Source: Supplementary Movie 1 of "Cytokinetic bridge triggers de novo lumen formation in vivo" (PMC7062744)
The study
The authors use live and fixed zebrafish (Danio rerio) embryos to ask whether and how cell division contributes to the building of Kupffer's vesicle, the fluid-filled left-right organizer. As a starting point they measure the mitotic index (the percentage of cells in mitosis) at different stages of the first 24 h after fertilization.

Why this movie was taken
It is part of the basic description of cell division in the early embryo. A live embryo expresses H2B-Dendra, a fluorescent histone that marks all nuclei (white on black), so the chromatin of each cell can be followed. No drug or other perturbation is mentioned. There is a single panel. The printed clock runs from 0 to 220 min over 45 frames, about 5 min apart; the embryo's age at 0 min is not stated. A scale bar is drawn but its length is not given, nor are the embryo's orientation and the microscope used for this movie.

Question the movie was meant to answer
How common are dividing nuclei in the embryo, and does this stay the same or change over the time filmed?

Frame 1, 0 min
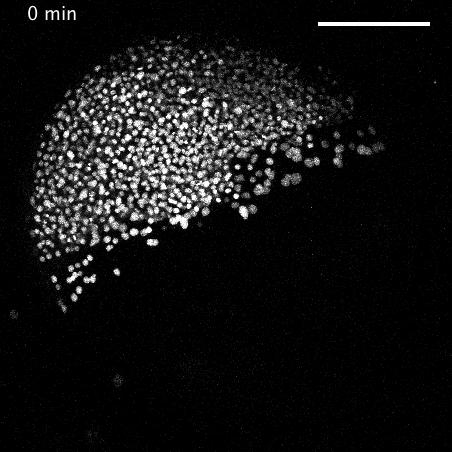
The embryo is a cap of blastoderm cells sitting on a large yolk cell, and H2B-Dendra labels the chromatin of each nucleus, leaving cytoplasm and yolk dark. From other work, zebrafish cells first divide in fast, near-synchronous cleavages; after the midblastula transition their cycles lengthen and lose synchrony, while the blastoderm thins and spreads over the yolk in epiboly. Because histone stays on the DNA, it reports the cycle: interphase nuclei are round and diffuse, metaphase chromatin packs into a compact bright bar, and anaphase separates it into paired bars. The movie asks what share of nuclei are in that brief condensed state, and whether the share changes.

Here roughly 650 resolvable nuclei, with more hidden beneath them, are packed into a cap that ends at a margin, with the yolk below still uncovered, so the embryo is probably a late blastula or in early epiboly. Larger nuclei, some clustered, lie just beyond the margin; they are probably yolk syncytial nuclei, which share the yolk cell's cytoplasm and normally stop dividing early. Most blastoderm nuclei look rounded, as in interphase. A few compact, elongated bright ones could be mitotic, but overlapping nuclei look similar, and one frame cannot show whether divisions are synchronous.

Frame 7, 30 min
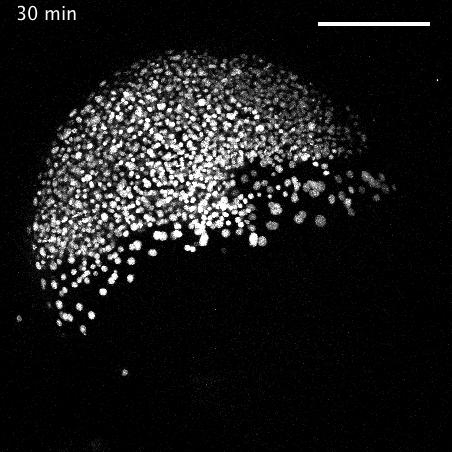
The blastoderm is moving vegetally over the yolk, as expected in epiboly, while individual cells divide out of step. The margin and the large nuclei ahead of it shift gradually vegetalward, but the animal side of the cap shifts the same way by roughly half as much, so part of this is the embryo drifting or turning. The true spreading is modest.

Two small nuclei divide in the sparse band between the deep cells and the large marginal nuclei. One packs its H2B-Dendra into a short bright bar at 10–15 min and is two small bodies by 20 min; a neighbour is a bar at 20 min and a pair by 25 min. All four daughters remain apart at 30 min, as expected after anaphase. They are probably enveloping-layer or other marginal cells. Most nuclei stay rounded and no frame shows a field-wide switch to condensed chromatin, which fits asynchronous cycles after the midblastula transition, although crowding prevents a reliable mitotic count. Several large marginal nuclei can be followed throughout without dividing, strengthening their identification as yolk syncytial nuclei; these are known to travel with the margin.

Nuclei also become more crowded in one stretch of the margin, perhaps an early germ ring or shield, though rotation that stacks layers along the line of sight could look similar.

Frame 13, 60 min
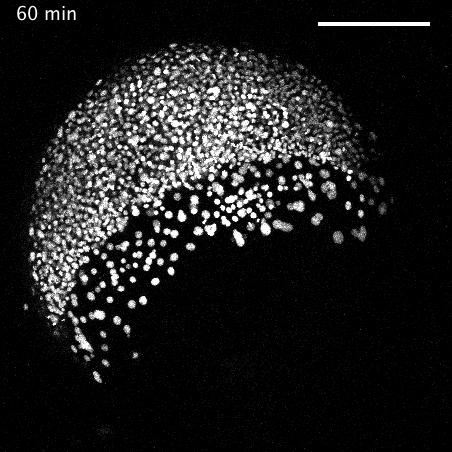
The dense mass of deep cells is separating from the nuclei leading over the yolk, probably as the germ ring forms and marginal cells turn inward. At 30 min the crowded stretch of margin almost reached the large yolk syncytial nuclei. Mostly between 40 and 55 min, its edge drew back toward the animal pole while those nuclei, drifting slightly sideways, did not, leaving a sparsely populated band. On the flank, margin and leading nuclei both moved vegetally. In other zebrafish work, epiboly pauses while deep cells internalize and converge; here inward movement is inferred, and tilting of the embryo may exaggerate the gap.

The retreat leaves behind a cluster of small, bright nuclei. Their grouping ahead of the margin suggests dorsal forerunner cells, the precursors of Kupffer's vesicle, and would make this side dorsal. Other isolated nuclei may be enveloping-layer or yolk syncytial.

H2B-Dendra shows no synchronous condensation, so division still looks asynchronous; a changing mitotic share cannot be judged here.

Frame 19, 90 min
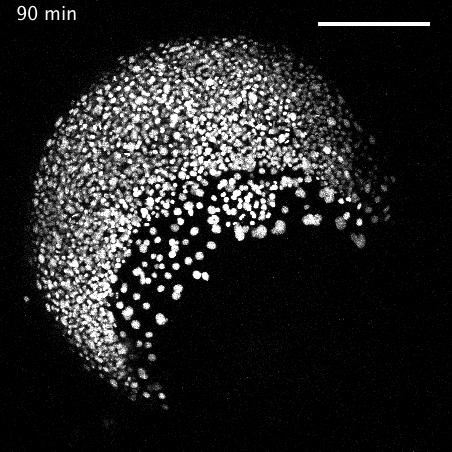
The deep cells are catching up with the leading nuclei, as expected when epiboly resumes after germ-ring formation. Beside the bright cluster, mostly after 75 min, the deep-cell edge loosens and scattered nuclei fill much of the bare band, while the large syncytial nuclei there barely advance. On the flank, margin and leading nuclei move together, partly because the embryo is turning and more of that margin comes into view.

The putative forerunner cluster stays compact beside the leading large nuclei and did not retreat with the deep cells. This strengthens its identification, since forerunners are known to attach to the overlying enveloping layer and travel ahead of the deep cells, but no lineage marker confirms it. Flank leading nuclei also shift toward the cluster and crowd closer, perhaps through convergence of the yolk surface; turning could contribute.

Followed leading nuclei persist without splitting, and the blastoderm still shows no synchronous condensation. Divisions there are therefore probably scattered, with no resolvable change in mitotic share.

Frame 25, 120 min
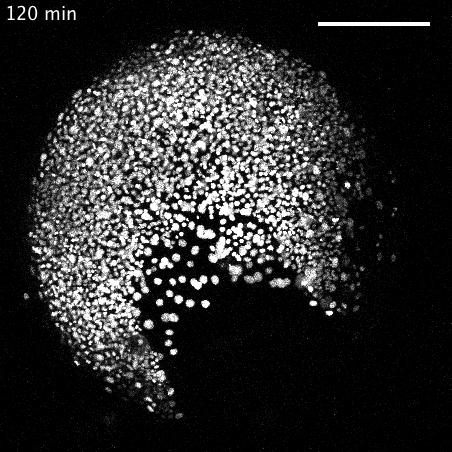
Epiboly has picked up speed: the blastoderm now covers more yolk and the margin is beginning to close in on the uncovered part. The large nuclei beside the putative forerunner cluster barely move until about 100 min, then advance steadily vegetalward with the cluster and the deep cells behind it. On the flank, leading nuclei move less and edge toward the open yolk, some lining up in rows. In other work, actomyosin in the yolk syncytial layer helps pull the margin vegetally; it probably acts here too. The unequal advance suggests that turning adds to the motion.

On one side of the cluster, deep cells have filled the bare band almost to the leading nuclei; a thin gap persists behind the cluster, which stays grouped. Joint travel with the syncytial nuclei fits forerunners tethered to the surface layers.

H2B-Dendra still shows no wave of condensation, so divisions probably remain asynchronous; crowding prevents judging whether the mitotic share changed.

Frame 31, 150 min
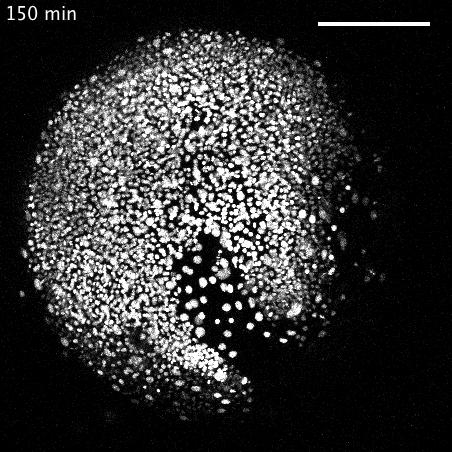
Epiboly is closing the margin: dense deep cells advance from both sides, narrowing the uncovered yolk to a notch, while leading nuclei spread from rows and foreshortened crowds across the strip between. Pull by the yolk syncytial layer and convergence probably contribute, but turning also swings the flank into view.

Three isolated nuclei divide at different times and places. A flank nucleus condenses at 120 min and is a pair at 125. One leader, large and mottled at 135 min, is small and compact at 140 and two small bright bodies by 145, still separate at 150. Near the vegetal rim of the opposite flank, a bright compact nucleus at 145 min becomes a pair at 150. Condensation followed by anaphase explains each. These are probably enveloping-layer cells, since syncytial nuclei normally no longer divide, so the leaders are likely a mixed population. Neighbours stay round, supporting asynchronous division, though three events among isolated nuclei give no mitotic share for the deep cells.

The earlier forerunner identification now looks weaker: that group loosens and merges with adjacent deep cells. A tighter mass of small nuclei on the opposite flank margin is another candidate, unconfirmed without a lineage marker.

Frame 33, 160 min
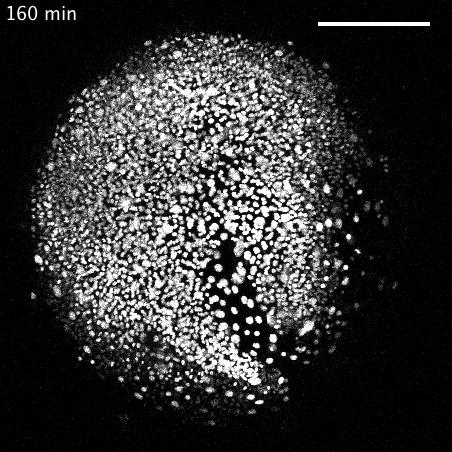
The deep cells keep closing over the yolk from both sides, and the strip of leading nuclei between them shrinks to a bit more than half its width. The two sides contribute unequally: the flank carrying the tight mass of small nuclei sweeps across fastest, while the opposite margin mostly moves vegetally. Since the whole embryo also shifts in the sweep's direction by about a third as much, part of this is drift or turning. The leading nuclei also crowd together, which fits a contracting, converging yolk surface, although foreshortening could add to it.

The candidate forerunner mass stays at the flank margin and stretches along its edge rather than dispersing, compatible with that identity but not proof of it.

The two probable daughter nuclei persist, still smaller than their neighbours, which strengthens the division reading. Their spacing shrinks along with that of nearby nuclei, so they are carried by the surface rather than re-merging. No other leader clearly divides, but on the sparse flank beyond the opposite margin one isolated nucleus turns bright and irregular at 155 min and forms a compact bar at 160, as in a cell entering metaphase. H2B-Dendra shows no synchronous condensation.

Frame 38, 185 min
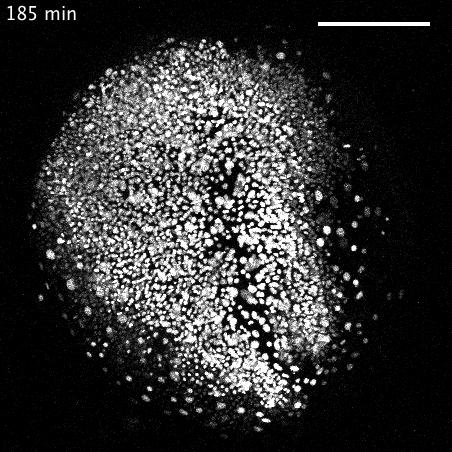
The deep cells continue to close over the yolk. Their two margins now flank a strip only about two or three leading nuclei wide, roughly half its earlier width, and those nuclei fall into rows. The narrowing is gradual, as expected for a converging surface drawn along by the contractile yolk syncytial layer. Both masses also extend vegetally, and the candidate forerunner group stays at the vegetal tip of its margin, still without lineage proof.

On the vegetal side of the far flank, the dense deep-cell field recedes, leaving scattered nuclei, probably of enveloping-layer or yolk syncytial origin. This may reflect deep cells converging toward the strip, but turning or focal depth could also contribute.

Cells keep dividing one at a time on both sparse flanks. The bar seen at 160 min is two small bodies at 165; a far-flank nucleus splits between 170 and 175 min; and another nucleus beside the opposite margin, a bar at 180 min, is a pair at 185. The presumed strip daughters remain paired until about 170 min, then become lost in the crowd. A bright elongated body at the opposite margin persists until at least 175 min, too long and large for a typical metaphase plate, so it is probably overlapping or dying nuclei. H2B-Dendra shows no synchronous condensation, and the mitotic share among crowded deep cells remains unresolved.

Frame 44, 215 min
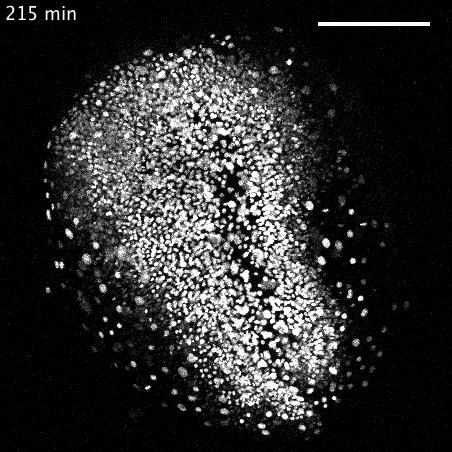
The deep cells are converging into a narrower, elongated band, as expected for the convergence and extension that builds the body axis. On the far flank, the dense field's outer edge retreats progressively toward the central strip, and the opposite edge moves inward slightly except near the vegetal tip. Isolated large nuclei beyond that opposite edge mainly shift vegetally, so turning alone is a poor explanation, although some vegetal travel is shared by the whole embryo. The vacated flank keeps sparse nuclei; those seen edge-on at its rim are thin and flat, suggesting enveloping layer.

The strip breaks into short gaps, and its vegetal notch largely fills. Large dim, mottled nuclei there persist undivided, fitting yolk syncytial nuclei below smaller, brighter surface nuclei. With tissue converging from both sides, the strip may lie along the axis rather than simply separating closing margins, as earlier notes assumed.

The candidate forerunner mass stays at the vegetal tip. Beside the opposite edge, one isolated nucleus that is a bar at 185 min becomes two bodies by 190, a further scattered division. At 215 min a few compact bars and a close bright pair on the flanks could be mitotic, but no synchronous condensation appears and the mitotic share remains unresolved.

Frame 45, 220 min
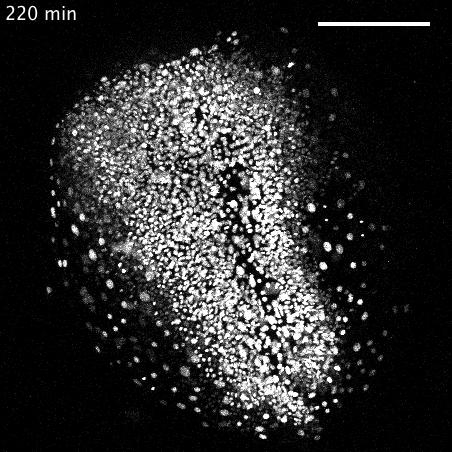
Cells on the sparse flanks beside the deep-cell band, probably enveloping-layer cells, are dividing. Two neighbouring nuclei on one flank and one near the vegetal rim of the other, thin bright H2B-Dendra bars at 215 min, are each replaced by two small bright bodies, one on either side of the former bar. This is how metaphase plates separate into anaphase chromosome sets, supporting the earlier mitotic reading of such bars. The neighbouring pair divides roughly along the band's length, and the third roughly along its own flank's edge; in other work, enveloping-layer divisions align preferentially with the animal-vegetal axis and slow once half the yolk is covered (PMC8034978). The close bright pair seen at 215 min does not move further apart, so its origin by division is less certain.

Most neighbours stay rounded: three dividing nuclei among roughly 80 isolated ones is at most local coincidence in timing. The band shows little convincing further convergence: flank nuclei and its edge move together as the embryo turns. The central gaps persist as a narrow cleft rather than closing.

Overall, the movie supports scattered divisions, but crowded deep nuclei leave any change in mitotic share unresolved.

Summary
The blastoderm spreads over the yolk, internalizes marginal cells and gathers into a band, while H2B-Dendra reports each nucleus's cycle state. At 0 min the cells form a cap, probably late blastula or early epiboly. By 60 min the deep-cell margin has drawn back from the leading nuclei, probably as the germ ring forms. Between 90 and 150 min the deep cells catch up, covering more yolk and flanking a sparsely populated notch. From 160 to 185 min the flanking masses approach each other, and by 215 min the far flank has emptied as deep cells converge into an elongated band, probably the forming body axis. The embryo also turned, so measured movements mix tissue flow with rotation. Pull by the yolk syncytial layer is known from other work and was not tested here. Large leading nuclei, probably yolk syncytial, persisted undivided while followed. Smaller isolated nuclei, probably mostly enveloping-layer, divided one or a few at a time: two between 15 and 25 min, three between 120 and 150, four between 160 and 190, and three between 215 and 220.

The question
The movie answers this partly. Most resolvable nuclei are rounded at every stage, so at any moment dividing cells look like a minority; at 215 min, three of roughly 80 isolated nuclei were metaphase-like bars that then split. No field-wide condensation appears, arguing against synchronous cycles during these 220 min, although five-minute sampling could miss very brief waves. At least twelve isolated nuclei clearly condensed and split, so division continues from the first half hour to the end. Whether the mitotic share changes cannot be read from these divisions. The authors' caption says the mitotic index decreases, but here deep nuclei overlap, the label brightens and saturates, and the sparse areas where divisions can be recognized grow and turn into view. More sightings late therefore need not mean more mitosis, nor do they contradict a decline across the whole embryo.

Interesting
On one flank, six divisions between 120 and 220 min all separated their chromosomes within about 30 degrees of the band's length, whereas those elsewhere varied. The divisions are fairly certain, the pattern moderate: foreshortening at the embryo's edge favours this direction, but tension could also orient them, as known for the enveloping layer (PMC8034978). Test this by tracking many enveloping-layer divisions in three dimensions with a membrane marker and laser-cutting nearby junctions.

A sparse strip becomes a cleft inside the deep-cell band between 150 and 220 min. It is clearly visible, but its identity is uncertain: it could be a boundary between axial and flanking tissue, or a delay in closure peculiar to this embryo. Axial-mesoderm reporters, optical sections and more embryos would distinguish these.

A tight mass of small nuclei stays at the margin from 150 min and reaches the band's vegetal tip. It could be dorsal forerunner cells, the precursors of Kupffer's vesicle, though an earlier candidate cluster lost its outline when deep cells reached it, so confidence is low to moderate. In other work, forerunners stay together at the dorsal margin (PMC4958335) and proliferate during epiboly (PMC6716676). A sox17 reporter with faster, higher-magnification imaging could confirm its identity and show whether those cells divide.

